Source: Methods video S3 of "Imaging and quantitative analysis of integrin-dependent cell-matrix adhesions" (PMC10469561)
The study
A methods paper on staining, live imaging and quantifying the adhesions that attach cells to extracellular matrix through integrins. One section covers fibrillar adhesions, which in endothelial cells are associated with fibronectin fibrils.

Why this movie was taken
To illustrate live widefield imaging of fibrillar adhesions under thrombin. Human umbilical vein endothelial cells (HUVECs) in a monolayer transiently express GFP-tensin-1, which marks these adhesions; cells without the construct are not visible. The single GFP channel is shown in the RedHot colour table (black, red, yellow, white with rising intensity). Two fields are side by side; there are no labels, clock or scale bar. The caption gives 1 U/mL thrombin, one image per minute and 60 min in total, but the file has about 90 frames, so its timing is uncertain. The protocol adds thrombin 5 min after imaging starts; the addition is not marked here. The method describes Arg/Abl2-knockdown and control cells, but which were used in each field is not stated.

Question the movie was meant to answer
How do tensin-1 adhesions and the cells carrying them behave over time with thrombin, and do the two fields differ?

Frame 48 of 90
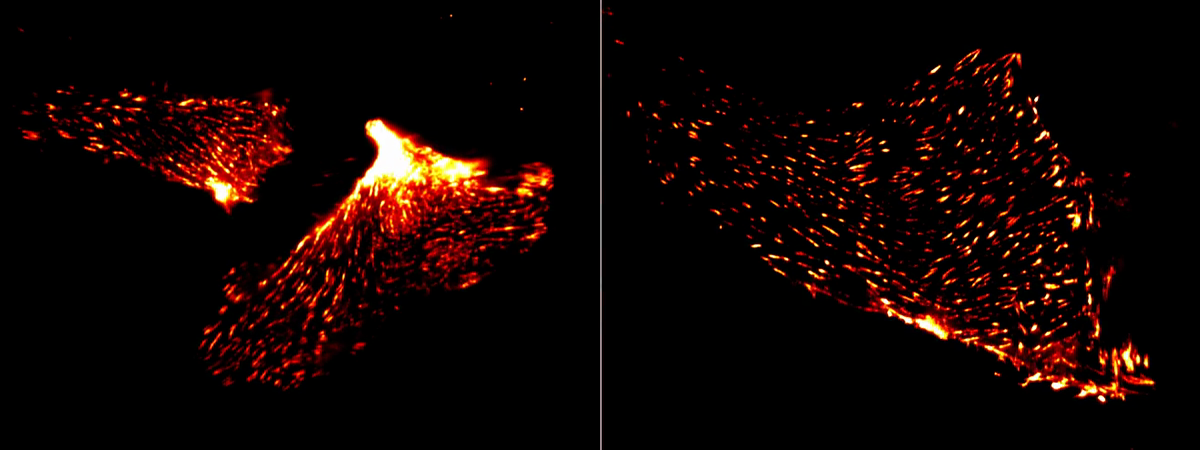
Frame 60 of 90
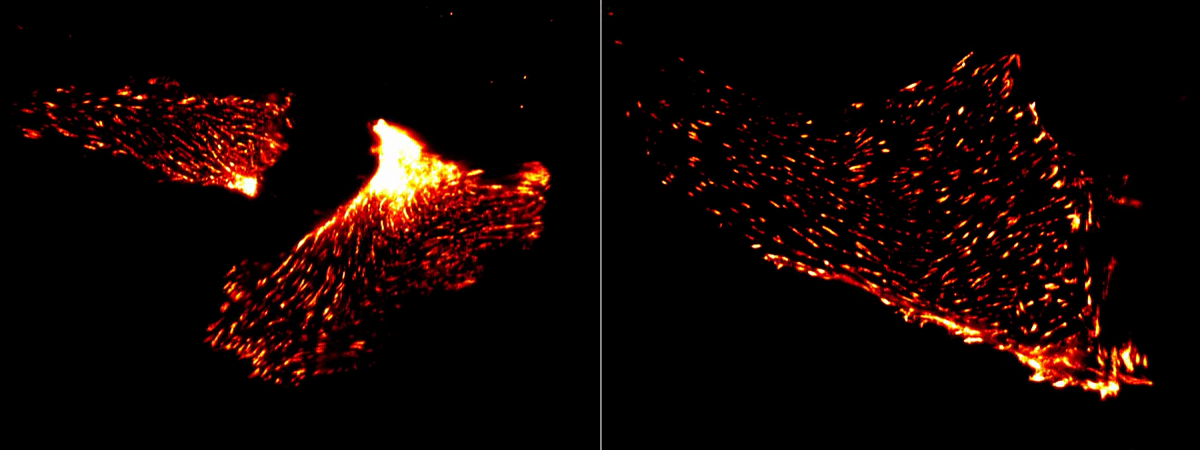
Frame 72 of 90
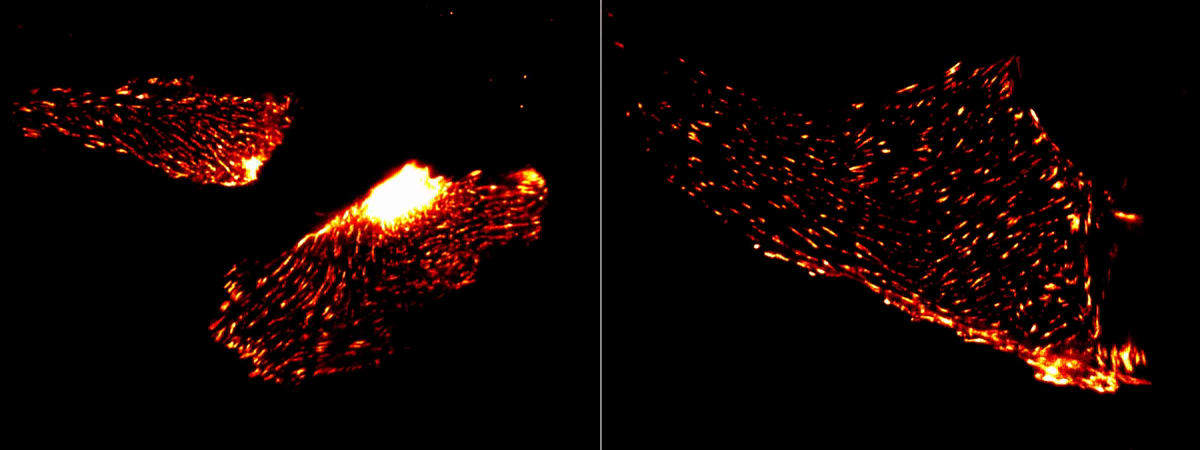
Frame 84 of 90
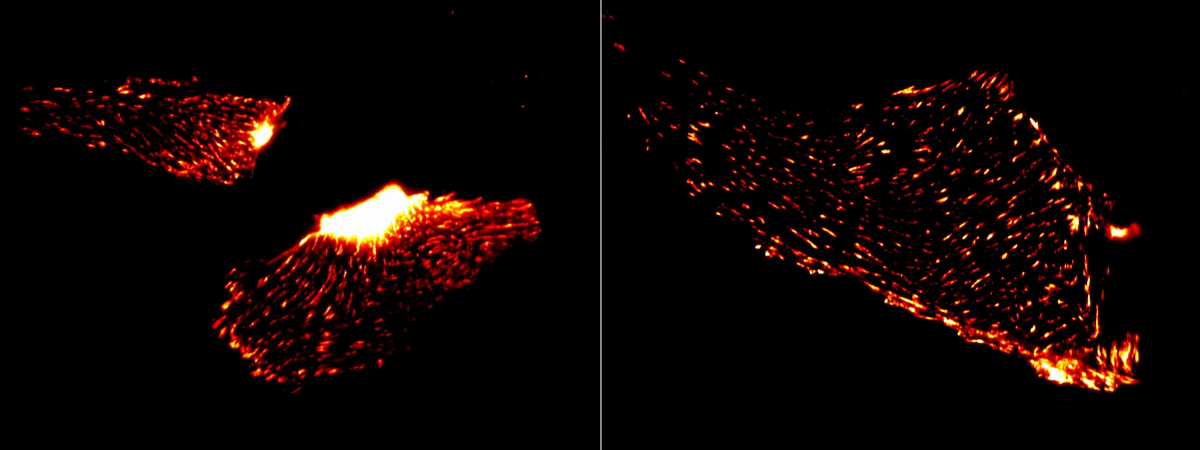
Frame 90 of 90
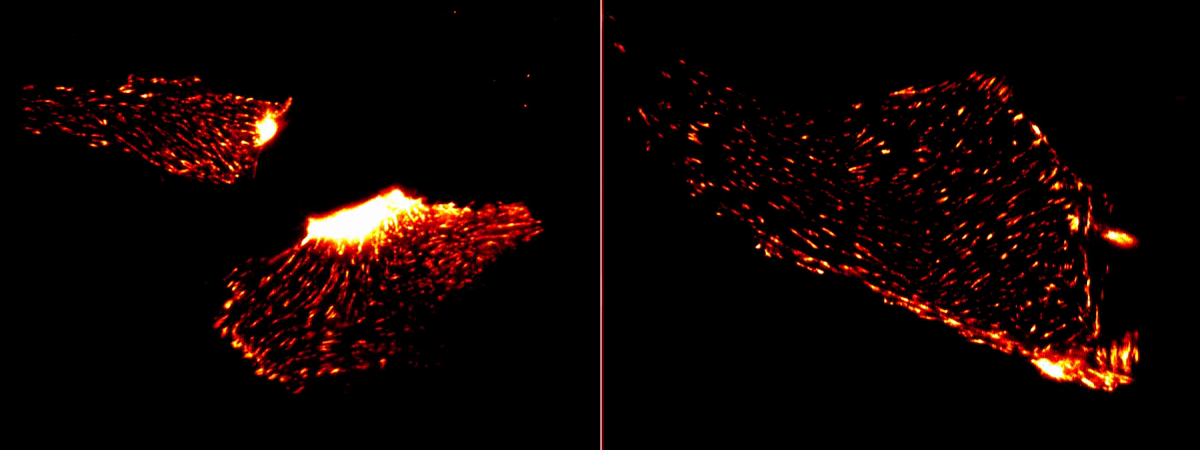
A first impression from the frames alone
The neighbour's dense knot moves around its corner and up the facing edge. Seen: the fringe condenses at the lower edge around frames 41-46. The knot reaches the facing corner by about frames 56-62, then passes it and sits midway up the facing edge by frames 79-90. The cell's outline and interior adhesions change little. Passing the corner is hard to explain by simple retraction toward a fixed anchor, which should stop there. Inference: cortical flow or a tension imbalance carries the knot along the perimeter, or it is a ruffle-like fold surfing the edge.

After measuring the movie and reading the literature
Adhesion-protein clump rounds cell corner, trailed by retraction
In a thrombin-treated blood-vessel cell, one bright clump of the adhesion protein tensin-1 travels along the edge and round a corner, and the stretch of edge it has just left pulls in while adhesions deeper in the cell stay put; the other two cells in the movie also show a clump moving along an edge that pulls in behind it, but without turning a corner.

What cannot be tested comes first: the movie has one channel, no depth and no cell without thrombin, so cause and mechanism stay open.

Thrombin makes endothelial cells contract and pull in their borders. The first reader noticed that the smaller GFP-tensin-1 cell in the left field gathers a bright knot which goes round a corner, and thought its outline hardly changed.

The travel is real. One knot condenses on the lower edge around frame 40, reaches the corner at about frame 65 and is well up the facing edge by frame 90. After drift correction the path is 112 px, about 26 um by the figure's scale bar. There is a single peak along the edge and an unbroken kymograph, so this is not one knot fading as another forms. It weakens at the corner, then regrows.

The rest needs correcting. Adhesions more than 25 px from the knot are indeed still, while features next to it are dragged along. The outline on this side, however, retracts at 1.4 px per frame 5-25 px behind the knot and hardly at all just ahead, with intensities clipped so glow cannot mimic a moving edge. The corner itself is cut back. Not all edge loss follows this order: the facing lobe had partly withdrawn before the knot came, and shifted control paths keep up to about half the rate.

All three labelled cells show an accumulation moving along an edge that retracts behind it; only one of three turns a corner. In the right cell, which the authors call resistant, a weaker patch moves along the lower edge with -1.34 px per frame behind it and -0.10 ahead, then spreads out. In the large left cell the edge falls behind the rear of the mass, but also under it, and timing relative to its front tip does not support the order. The two vinculin movies have other cells and no thrombin.

The likeliest reading is a moving retraction front: loosened edge is gathered into a bundle that advances as the next stretch lets go. Flow- or tension-driven transport that then triggers retraction remains possible; a ruffle on an unchanged edge is unlikely. Invisible unlabelled neighbours may contribute.

The source paper plots this track in Fig 6A, a coloured band along the right cell's edge in Fig 6B, and mentions polarized accumulation before retraction. The group's earlier study reports the accumulation and sliding. What is left as new is the sideways travel with edge loss behind; I found no such statement in the passages read or in ten searches. It rests on three cells in one movie.

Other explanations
(1) Lateral cortical flow or unequal edge tension carries the knot, retraction being a consequence (about 22%). For: knot leads retraction; features within 25 px move with it. Against: no movement beyond 25 px. Cannot be separated from the best explanation with one channel.
(2) General thrombin retraction of the whole margin, with the knot only an onlooker (about 6%). For: background retraction in the shift controls and at 10 deg. Against: the strongest retraction lies 5-25 px behind the accumulation in two cells and behind the mass's rear in the third.
(3) Ruffle-like fold surfing an unchanged edge (about 3%). For: blurred glow. Against: lasting edge loss, 50-frame life.
(4) Unlabelled neighbour cells push or pull the edge (about 3% alone, possible contributor). Invisible; cannot be tested.
(5) Drift, splice or relay of two knots (under 1%): checks against. Glow from the saturated knot faking retraction: reduced by clipping and by before/after comparison when the knot is away; less well excluded in the large cell.

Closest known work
NEAREST: PMC7996118 (opened, passages around tensin and retraction; same HUVEC/GFP-tensin-1/thrombin experiment): 'strong polarized accumulation of tensin' in control cells and 'sliding, accumulation, and eventual disappearance' of fibrillar adhesions, reduced by Arg knockdown. Left as new: travel of the accumulation along the border, past a corner in one cell, with edge loss behind it. Its figures could not be viewed here.
PMC10469561 (source, opened): same cell; track plotted, accumulation and retraction named; corner passage and order not measured in what was read.
PMC4320108 (opened, passages): GFP-actin HUVECs under thrombin; centripetal retraction and recoil of cortical fibres; no lateral travel in the passages read.
PMC7380942 (opened, passages): RhoA/Rac1 waves reach the cell rear, which then retracts; different cell and geometry.
PMC3305346 (search abstract only): curvature waves along the sides of Dictyostelium; no adhesion cluster.

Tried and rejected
Tests that could not be run or came out against: no actin, myosin, membrane, z or no-thrombin control; adhesion displacement not measured in the other two cells; tip-relative edge velocity in the large cell did not support the order (partly spoilt by rays meeting no cell; a check repeats it with those removed: -0.3 just behind the tip, where the mass still lies). First measurement of the right cell failed because the sampling band missed the edge; redone with a wider band, where the peak hops back once (frames 56-57, outside the window used) and a few edge columns are spoilt. Whole-cell masks merged background or flickered and are not used. Unclipped edge velocities far ahead of the knot were noise. Saturation limits intensity as a measure of tensin amount. Relay of two knots, drift and splicing rejected.

